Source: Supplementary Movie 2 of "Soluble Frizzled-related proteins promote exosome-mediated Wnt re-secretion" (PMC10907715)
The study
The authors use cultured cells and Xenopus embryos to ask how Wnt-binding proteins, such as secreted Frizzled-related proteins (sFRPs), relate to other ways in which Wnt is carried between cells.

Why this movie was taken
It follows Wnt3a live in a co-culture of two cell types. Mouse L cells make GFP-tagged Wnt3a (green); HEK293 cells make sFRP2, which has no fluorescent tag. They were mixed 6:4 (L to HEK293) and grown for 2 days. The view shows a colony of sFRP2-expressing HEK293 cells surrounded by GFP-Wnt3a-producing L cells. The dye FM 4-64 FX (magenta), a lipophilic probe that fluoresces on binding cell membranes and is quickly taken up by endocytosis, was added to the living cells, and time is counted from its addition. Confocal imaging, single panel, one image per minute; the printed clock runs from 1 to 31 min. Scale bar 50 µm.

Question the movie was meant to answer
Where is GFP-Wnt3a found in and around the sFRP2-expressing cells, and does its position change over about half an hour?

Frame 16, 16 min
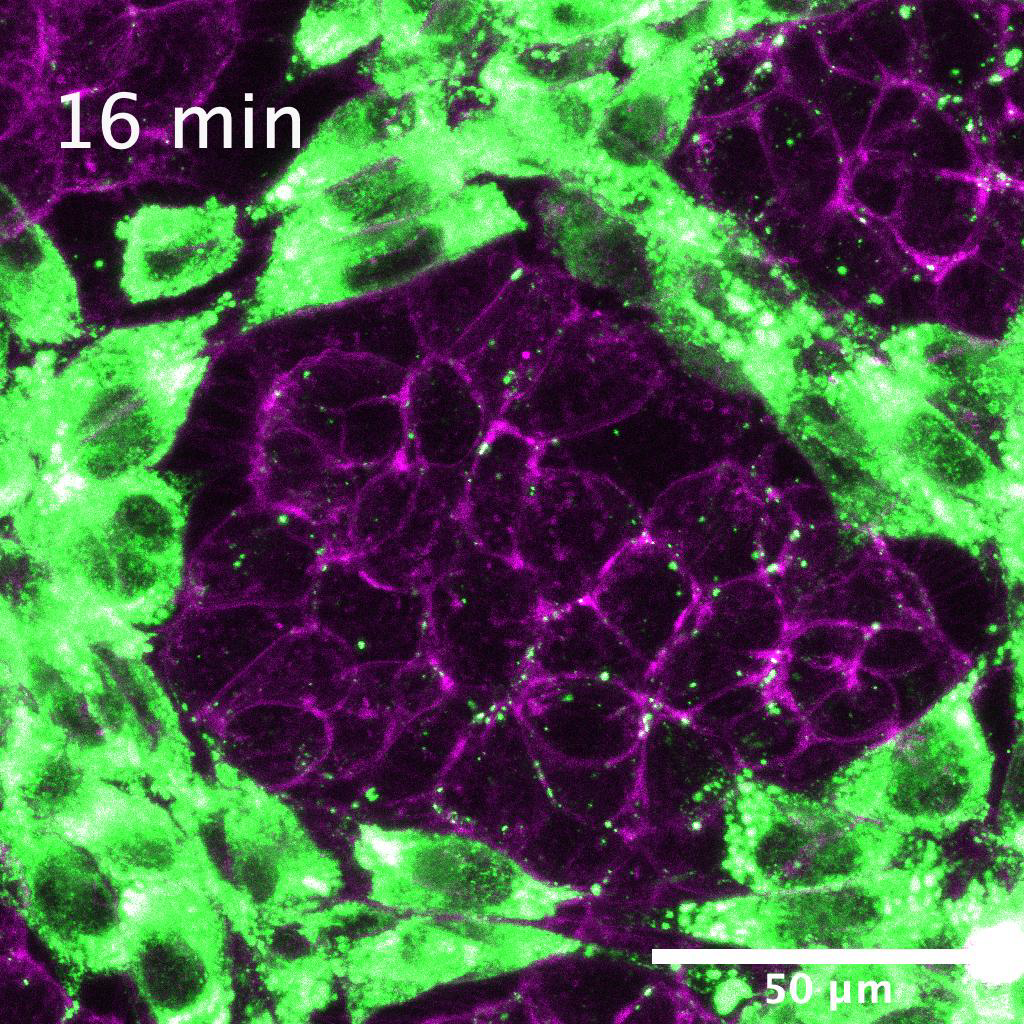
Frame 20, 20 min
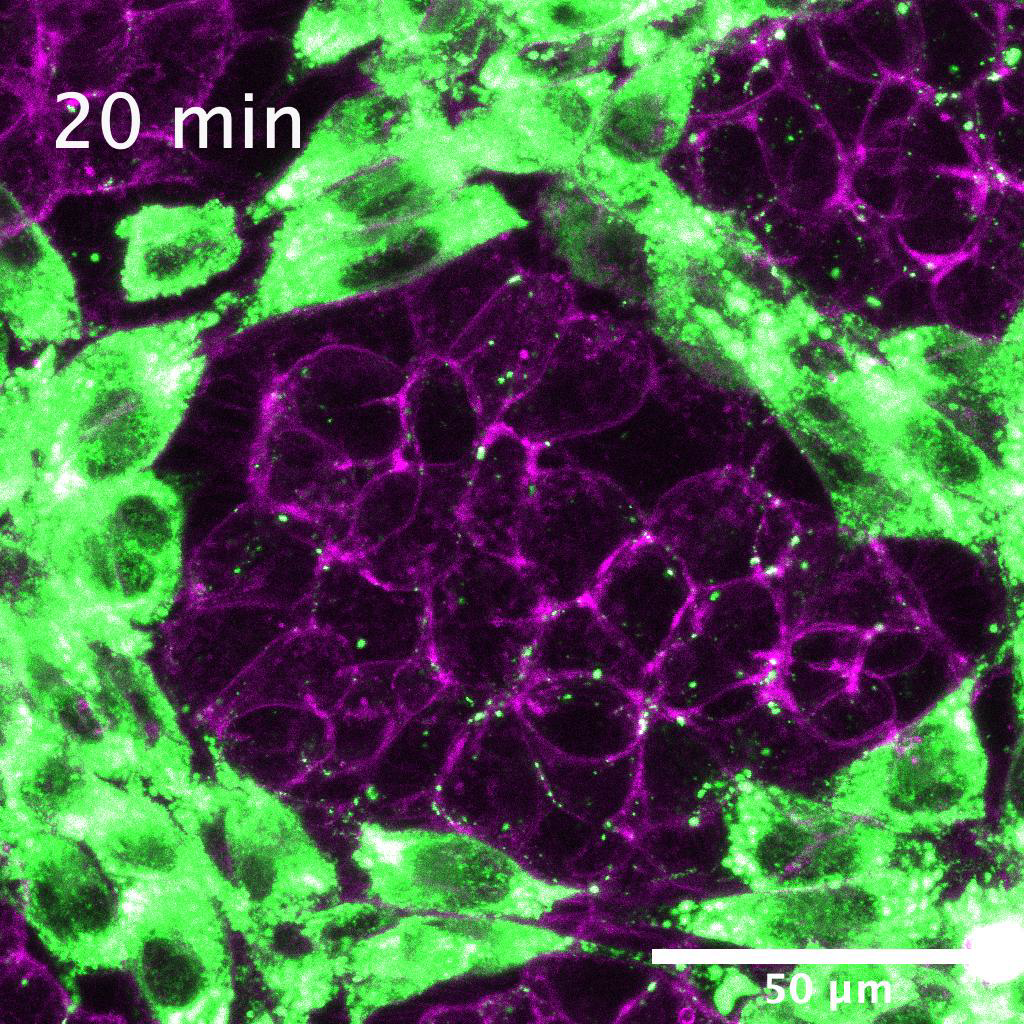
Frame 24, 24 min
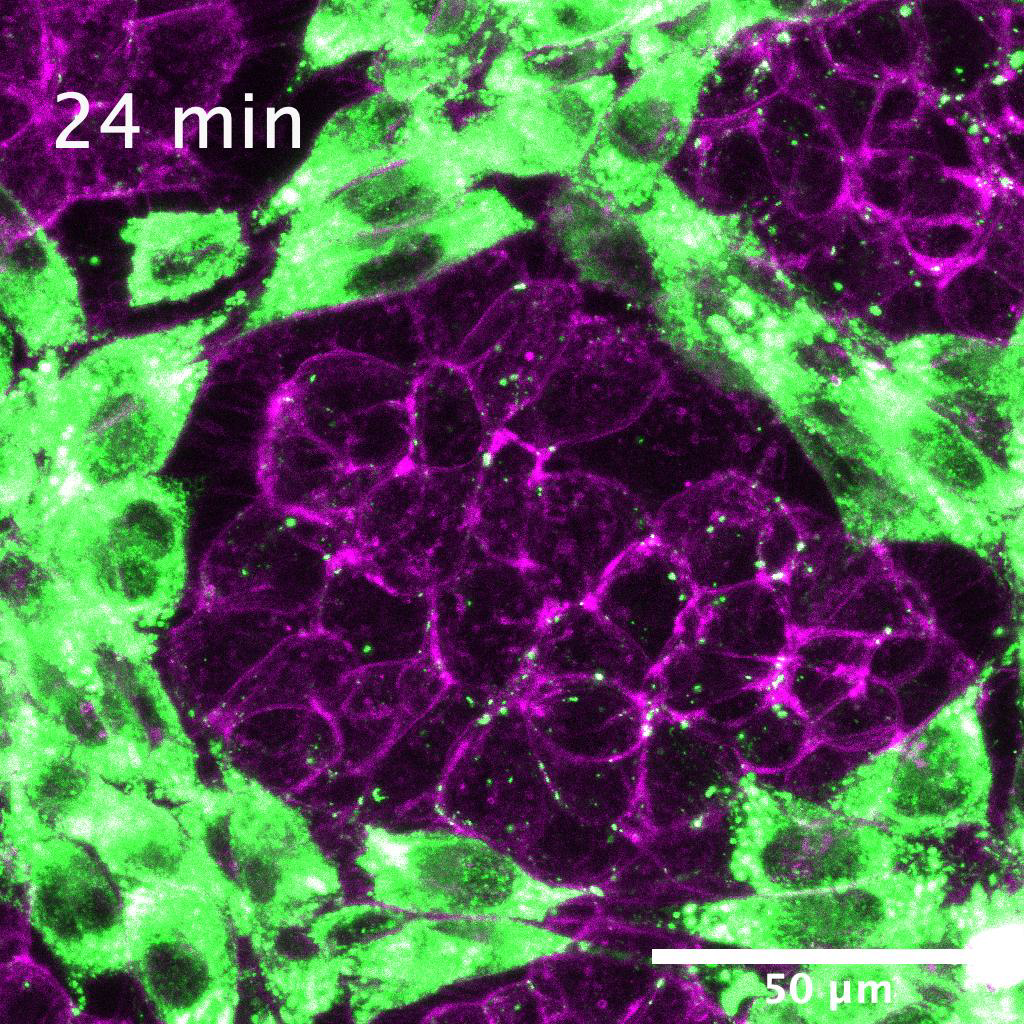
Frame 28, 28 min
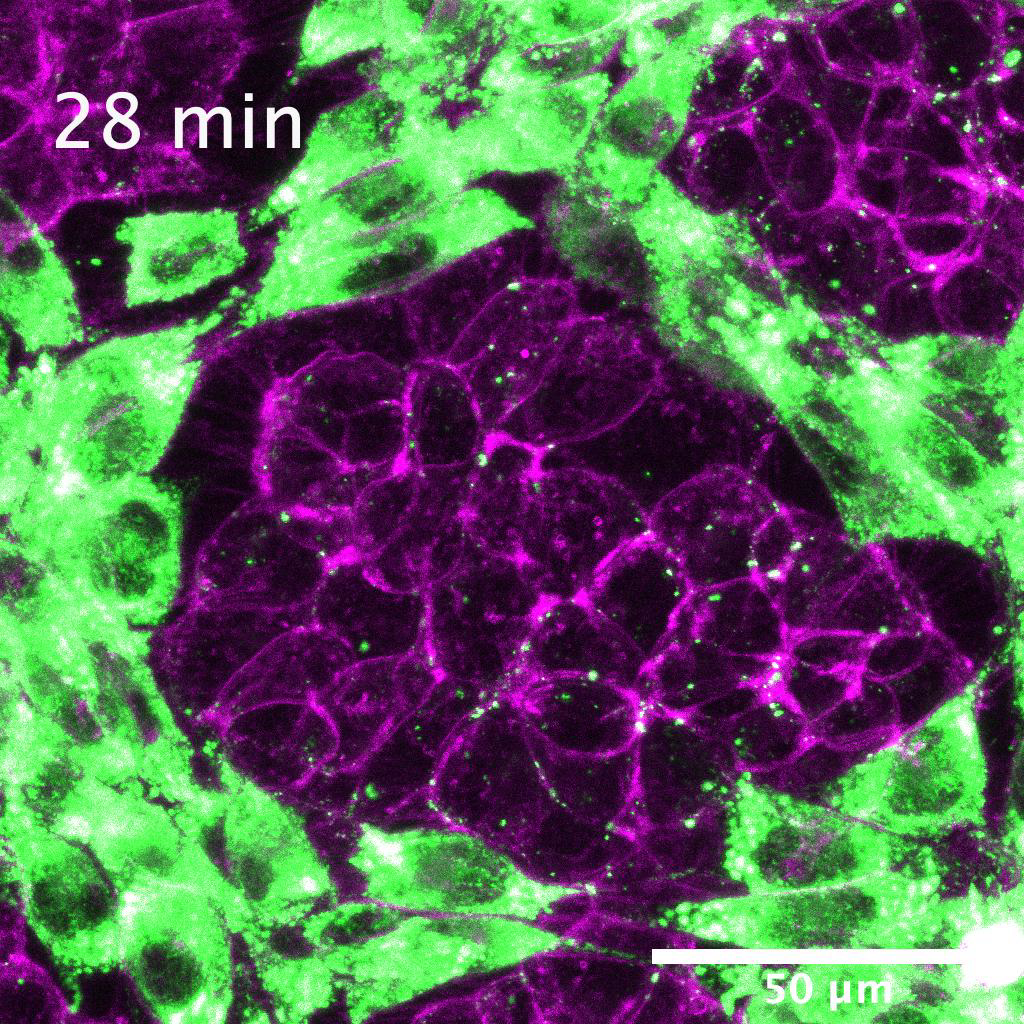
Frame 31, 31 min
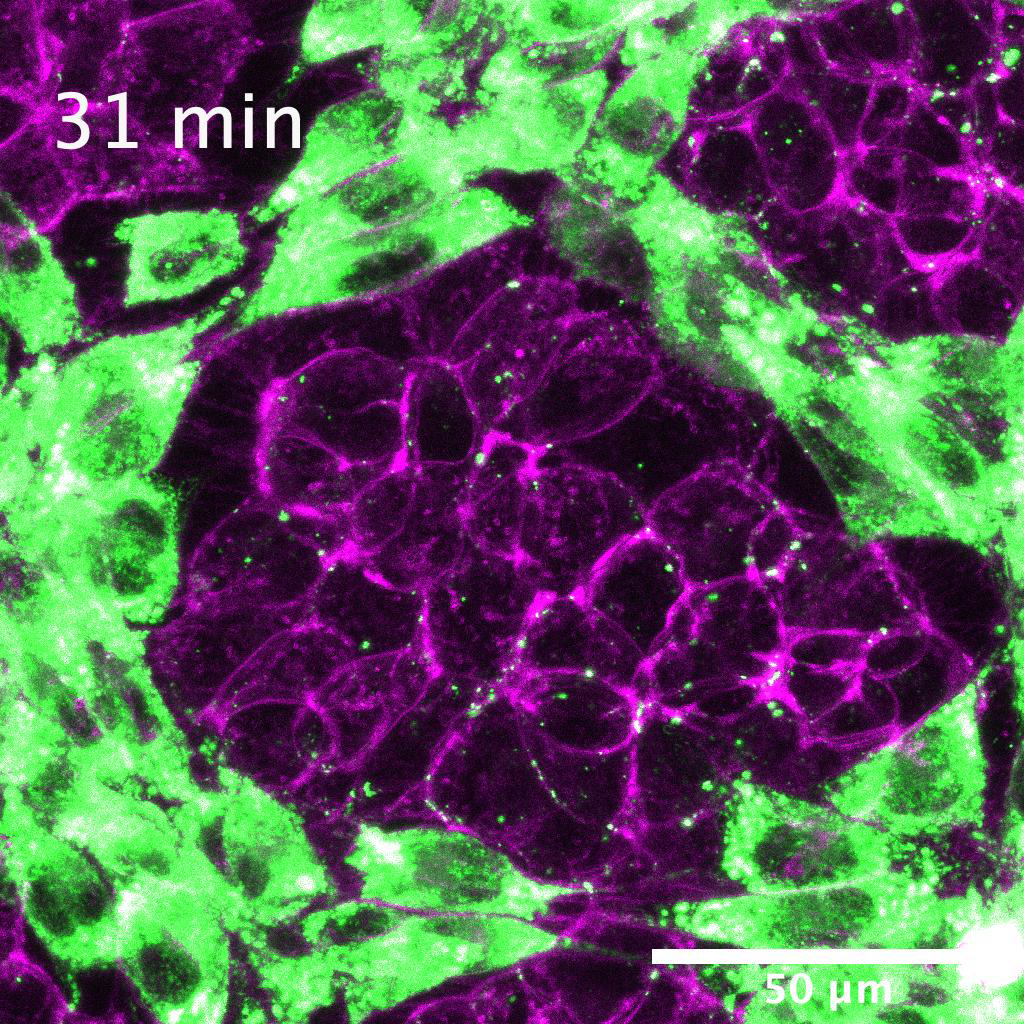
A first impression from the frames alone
One large Wnt punctum leaves the border with dyed membrane, then stops about 2 µm inside and keeps its GFP. The punctum sits on dyed membrane through 15 min, is displaced inward at 16 to 20 min, and then holds its place with dye and visible GFP to 31 min. Endocytosis explains the shift, but there is no clear onward transport or loss of GFP over the next 15 min. Early endosomes commonly move and acidify as they mature, so the stop needs explaining. As inference, the punctum may be in a stalled or neutral endosome, or still in a deep surface invagination connected to the cleft.

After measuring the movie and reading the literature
Published Wnt dot parts from border; stall unproven
One bright Wnt dot does end up about 2 micrometres from a dyed cell border, but it is the very dot the authors tracked in their figure, and its later calm and steady brightness are shared by most of the dots that could be followed in the same colony.

The tests that would decide this case are missing: there is no z-stack, surface quencher, pH reporter or endosome marker for this dot. Its position inside the cell and its compartment are therefore inference. All claims about it rest on one dot in one cell.

The dot is real and is the authors' own example. Movie 3 is a crop of this movie, and Fig. 2g follows the dot from 1 to 31 min as Wnt3a uptake. I also opened Fig. 1 and Supp. Figs 8 and 11; none gives depth for this cell.

The gap is seen. It reaches 1.4 µm at 16 min and 2.3 µm at 21 min. The border before then is faint, and at 15 min the gap reads 0.40-1.17 µm depending on axis. I first thought border retreat explained about two fifths of it. A fixed-axis check went against that: from 15 to 21 min the dot moved inward 0.84-1.42 µm on four of four axes, the border outward only -0.08 to 0.78 µm. The inward move therefore stands, but it is the end of a longer slide, partly with the tissue, not a step from rest. A membrane strand that met the dot at 9-12 min also drops from view, so depth remains a concern.

Dye on the dot is not established. Its red signal is as strong in the first five frames as in the last five (72 and 76; no trend over 31 frames), while membrane red rises about threefold. Bright GFP in L cells also displays red and blue. Against this, the dot has a higher red share than most brightness-matched dots, already at 1 min, so some dye is possible.

Steady green is sound in this processed movie; a 30% loss would show. It is also common: 60 of 63 dots followed from 16 to 31 min keep over 80% green, though 16 of 79 were lost. Among the 17 followed far from dyed membrane, 15 do so, with median shift 0.76 µm, the same as this dot. Dots near membrane behave alike, so steadiness cannot tell inside from outside.

No stall needs a special cause. Early endosomes often rest and EGFP stays visible in mild acid, although EGF endosomes in HeLa do normally move inward. I favour an ordinary internal Wnt carrier at 65%. What remains is a caution about depth and display colour.

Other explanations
Exclusive with the best reading; about 3% left for others.
1. Extracellular or surface-attached, in a fold or on membrane out of the plane (20%). For: a strand met the punctum at 9-12 min then left view; constant green; puncta near dyed membrane behave the same (45 of 46 keep more than 80%), so steadiness cannot separate inside from outside. Against: own inward motion on four of four axes; no dyed membrane resolved around it later.
2. Border or focus change alone (7%). For: magenta frame correlation dips at 21-24 min, border moves up to 0.78 µm on one axis. Against: punctum moves more than the border on all four axes; L-cell region drift at sampled frames is only 0-5 px.
3. Stalled or abnormally neutral endosome (5%). For: little net motion, no green loss. Against: the same in most followed puncta; no marker; EGFP survives mild acid.

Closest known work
Nearest: PMC10907715 (opened), the same punctum in the same movie, read as endocytosis. Left as new: only the remark that it then stays near the border with steady green, which is ordinary here, and the caution about depth and display colour.
PMC3167862 (passages opened): GFP-Rab5 early endosomes mostly move short distances or rest; different cargo and 28 frames/s. PMC4207750 (passages opened): EGFP visible at pH 5.5-6.5; fixed, permeabilised cells. PMC3091875 (passages opened): EGF endosomes normally acidify and go perinuclear, and stay peripheral under dynasore; in HeLa, no Wnt; this supports asking about onward movement. PMC4163645 (passages opened): live Wnt8 uptake from surface clusters in zebrafish. PMC5719454 (passages opened): N-acetyl-rich heparan sulfate clusters rarely internalised in Xenopus; untested here.

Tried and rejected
Border retreat as a main cause: my first projection gave about two fifths; fixed-axis remeasurement gave -0.08 to 0.78 µm against 0.84-1.42 µm for the punctum, so I withdrew it. Sudden step from rest: rejected. Dye carried inward: not demonstrable, as red does not follow loading, though the ratio is higher than in most matched puncta. Clipping hiding a GFP loss: unlikely for 30% or more. Uniqueness: rejected by 79 puncta, split into near and far from dyed membrane. Stage drift: small in the L-cell region. One registration script failed and was rerun.

